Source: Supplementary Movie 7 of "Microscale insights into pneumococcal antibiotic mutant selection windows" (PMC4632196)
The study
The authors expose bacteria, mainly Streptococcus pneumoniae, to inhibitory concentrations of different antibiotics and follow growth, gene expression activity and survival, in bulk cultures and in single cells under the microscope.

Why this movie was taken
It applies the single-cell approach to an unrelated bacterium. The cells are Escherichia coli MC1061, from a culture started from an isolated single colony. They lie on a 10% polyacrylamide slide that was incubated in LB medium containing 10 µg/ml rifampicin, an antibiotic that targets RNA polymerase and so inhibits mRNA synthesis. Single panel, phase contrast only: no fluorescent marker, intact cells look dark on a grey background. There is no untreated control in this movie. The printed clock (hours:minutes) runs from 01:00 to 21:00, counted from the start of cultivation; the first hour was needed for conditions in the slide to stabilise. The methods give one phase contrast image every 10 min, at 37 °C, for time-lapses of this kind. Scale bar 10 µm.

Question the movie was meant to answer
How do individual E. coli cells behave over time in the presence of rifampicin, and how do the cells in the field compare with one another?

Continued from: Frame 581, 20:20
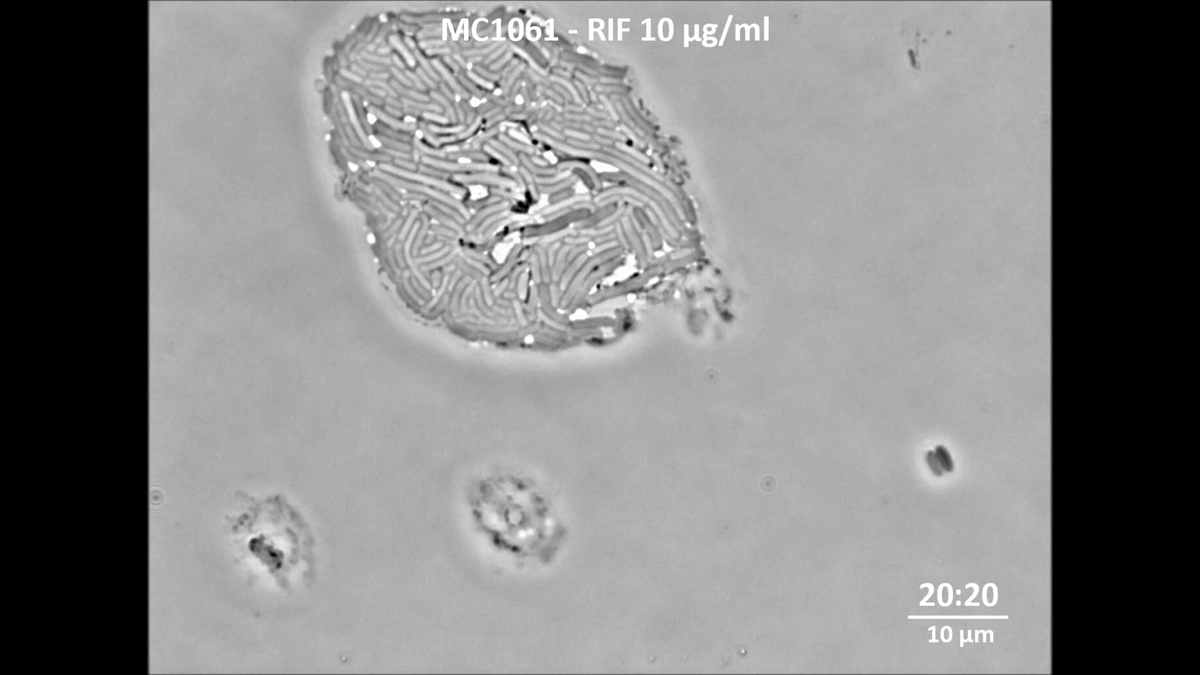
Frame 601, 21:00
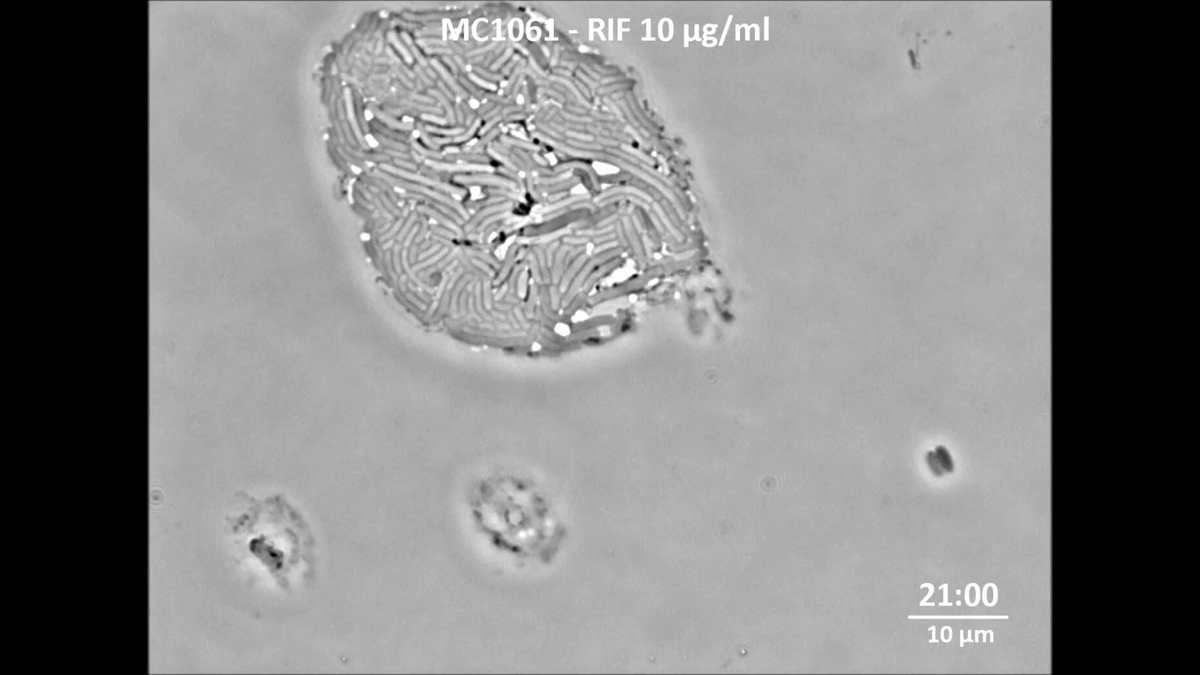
The surviving lineage is still elongating at the end of the movie, about sixteen hours after its first filmed division. Rods at the far end and along the adjoining flank push the margin outward by up to roughly 1 µm in forty minutes. A bright space opens behind the dark edge rods near the persistent slit by 20:40 and enlarges by 21:00, probably because growing neighbours pry the pack apart, though I cannot exclude a lost cell.

Just inside the far end, a patch of rods loses its crisp outlines from 20:40, beginning beside a branching bright gap. Lysis of several neighbours or rods riding into a second layer could explain this. In the splayed stack on the concave flank, a dark, rounded body enlarges from 20:40; it could be another swelling cell or an overlap. The dark sister cell stays intact.

The five founders thus end differently: three grew early and broke down, one grew slowly at first and then produced a large colony despite scattered death, and the pair never grew or burst, although one of its cells is much paler than the other. Heritable resistance, tolerance and local conditions remain unseparated; regrowing survivors on fresh rifampicin and sequencing *rpoB* would help distinguish them.

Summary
*E. coli* needs continuous transcription because its mRNAs are short-lived. Rifampicin blocks RNA polymerase early in RNA synthesis, but cells can grow if inhibition is incomplete. Three four-cell groups elongated from 01:00 and reached about seven or eight cells by 02:20. Two began breaking down at 02:40 and the third soon after. Most of their rods were ghosts or debris by 08:50, though one curved rod lasted until 13:00 and a dark rod in the farthest group became granular only gradually.

The solitary dark cell was slow rather than arrested: it lengthened by about a third, to 6.4 µm, by 03:40, then accelerated and divided by 04:40. Its descendants at first doubled in under an hour, and the colony was about 31 µm long by 09:50. Continued elongation in the crowded pack made rods buckle and broadened the colony. Patchy lysis followed from 11:10, yet the colony kept adding roughly 70 µm² an hour, as it had since about 09:00, until 21:00. That is near-linear growth, so the rate per unit of colony fell steadily. It reached the neighbouring dead colony around 17:30.

The pair never divided and kept its outlines, but its two cells diverged. One lost about half its contrast by 06:00, partly regained it between about 10:00 and 13:00, then faded again; its partner stayed much darker.

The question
Individual cells respond very differently in the same rifampicin slide. Three founder groups grew early and then lysed (01:00, 05:00, 11:30), one cell lagged and founded a lasting colony (05:00 to 21:00), and one pair stayed undivided without bursting (throughout). Early growth therefore did not predict survival.

The movie answers the question clearly as a description of behaviour, but only partly as a comparison of causes. With five starting groups, outcome frequencies cannot be estimated. Without an untreated control, slowing and death cannot be firmly credited to rifampicin. Phase contrast cannot distinguish *rpoB* resistance from tolerance, drug loss or local conditions, or show whether the pair is viable. The study's rifampicin panel with pneumococci shows a similar contrast, one of three groups forming a colony, so such unequal fates are not confined to this field.

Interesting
The only lasting lineage came from the cell that looked denser and did not divide for over three hours. Slow growth could have delayed drug damage, or the cell could have carried a resistance mutation; these are compatible. The lag is certain, its meaning is not. Recover survivors, sequence *rpoB*, measure their inhibitory concentration, and compare many cells of known starting state with untreated controls.

Cells often swelled or became ghosts after growing, sometimes in rows within ten minutes (11:10, 13:30). Transcription inhibitors usually arrest cells, so unbalanced wall synthesis, prophage induction or confinement could contribute. I am confident of lysis, but not of its cause. Test osmotic protection, softer gels, drug-free slides and membrane-permeability dyes.

One cell of the pair paled, then darkened again as the pair's area shrank slightly, while its sister stayed dark beside it. A change in water content or dry mass would fit, in a dormant cell or a dead one with a persistent envelope. The early difference between the two cells is not a focus effect, because both lie side by side in the same image, although late fading comes with blurring. Test with propidium iodide, quantitative phase imaging and drug washout.

